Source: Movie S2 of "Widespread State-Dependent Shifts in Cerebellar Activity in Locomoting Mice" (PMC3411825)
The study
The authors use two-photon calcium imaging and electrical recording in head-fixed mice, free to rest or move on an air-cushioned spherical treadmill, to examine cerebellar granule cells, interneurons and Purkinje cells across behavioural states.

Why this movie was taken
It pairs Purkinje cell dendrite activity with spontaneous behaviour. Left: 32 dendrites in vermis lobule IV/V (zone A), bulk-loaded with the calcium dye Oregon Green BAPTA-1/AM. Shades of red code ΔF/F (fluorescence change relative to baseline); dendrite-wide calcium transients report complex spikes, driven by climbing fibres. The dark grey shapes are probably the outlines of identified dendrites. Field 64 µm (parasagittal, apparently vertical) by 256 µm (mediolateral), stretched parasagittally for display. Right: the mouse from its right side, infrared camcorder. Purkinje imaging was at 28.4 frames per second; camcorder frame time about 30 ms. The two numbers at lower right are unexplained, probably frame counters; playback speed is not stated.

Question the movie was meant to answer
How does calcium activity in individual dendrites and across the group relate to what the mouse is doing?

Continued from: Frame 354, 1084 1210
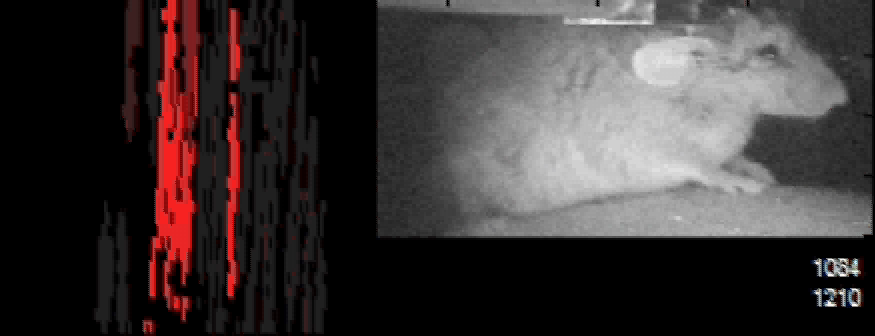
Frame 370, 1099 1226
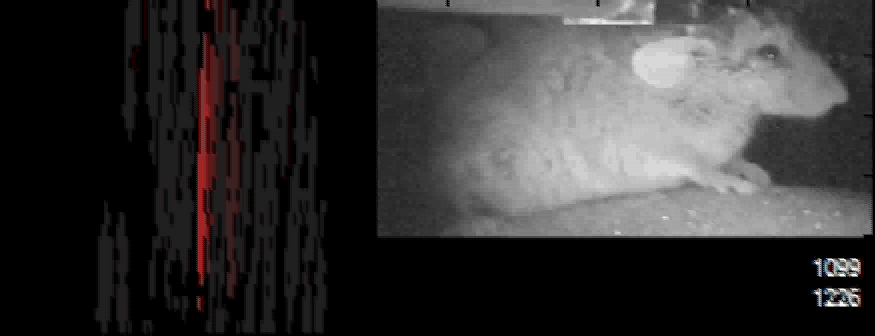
The olive drops back to driving single Purkinje cells and near neighbours as the mouse holds still. Over about 0.53 s both forepaws stay planted side by side with no step, and only the rump and flank contour shifts slightly, so this could be a halt or another pause within the bout.

The compact cluster gains a few neighbours in the next frame, then clears its calcium over about 0.2 s. The separate dendrite outlasts it, joined briefly by a neighbour, then fades gradually, perhaps because of an extra complex spike or slower clearance. A short edge dendrite next fires in the same frame as a small group of middle neighbours, and fades slightly later than they do. Soon after, two well-separated dendrites light while those between them stay mostly near baseline; one soon goes dark and the other is now dimming beside a fainter neighbour.

This sparse, shifting activity resembles the opening rest, at about one transient per dendrite per second in both, fitting spontaneous olivary firing with less shared excitation. Similar lulls occurred during walking, however, so half a second cannot establish a return to the resting state.

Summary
Each Purkinje cell typically receives one climbing fibre from the inferior olive. Its input triggers a complex spike and a dendritic calcium transient, so the dye reports olivary output across 32 dendrites, each painted with one value. Counters 750-1099 span about 12 s if the upper one numbers imaging frames.

While the mouse rested (750-792), single dendrites and groups of up to about a third fired, then nearly all fell silent. At 793 nearly the whole group lit within one frame; the forepaws began to shift about one frame later and one lifted within about 0.1 s, and walking followed. During walking, activity alternated between lulls, regional groups (829, 850-860), sequential volleys on opposite sides (927-932) and broad volleys (958, 984, 1016), each largely cleared within a few tenths of a second. At 1045 separated clusters fired with the forepaws planted. After another pause, nearly half the group fired as a forepaw lifted (1065-1067) and one stride followed. By 1084 the mouse was still again; a compact cluster fired, then activity turned sparse.

Shared olivary excitation, tightened by gap junctions, probably produced the grouping, but the movie does not show olivary neurons.

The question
Partly answered. Across the group, dendrites fired sparsely at rest, almost together around movement onset (793), and in recurring local or broad volleys during walking. Transients ran at about 1.1 per dendrite per second at rest, 1.6 while walking and 1.0 in the last still period. Synchrony in walking far exceeded that of traces shifted independently in time. Coordinated firing thus accompanies movement, but is not confined to its onset and needs no visible step (1045, 1084).

Individual dendrites showed no obvious fixed link to limb position: similar postures accompanied different active cells (879, 924, 958). Group firing was not significantly locked to the roughly 3 Hz stride, though weak or single-cell locking is not excluded. With one clear onset, one partial restart and little rest, the movie cannot establish cause or a reliable rate change.

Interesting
1. Local rebound: clusters rebrightened about 0.14 s after the volley at 793 and 0.15-0.25 s after that at 958. Olivary rebound or subthreshold oscillation could favour this, as could limb feedback. Population firing showed no regular rhythm over the bout, which fits the brief, variable complex-spike rhythms reported in awake mice [PMC6538185]. Confidence: moderate that they refired, low on mechanism. Test: compute volley-triggered correlations over many bouts, then block olivary gap junctions or T-type calcium channels.

2. Subgroups within one zone: at 984 an edge block stayed largely dark during a broad volley, and that block fired about 0.15 s later. Correlation between dendrites fell with mediolateral separation, as known for spontaneous firing [PMC3747314], so subgroups may be parts of a gradient. Confidence: high that activity splits, low that groups are stable. Test: cluster long recordings, map zebrin bands and trace climbing fibres.

3. Volleys at movement starts: near-complete firing at 793 and nearly half the group at 1065 came as a still mouse lifted a forepaw. Quiet also preceded both, but over the whole bout volleys were not preceded by less activity than random times, so recovery from silence is a weak explanation. Confidence: low, with two starts and volleys that also came during stillness. Test: align many starts and stops to volley size, with synchronised clocks and correction for brain motion.

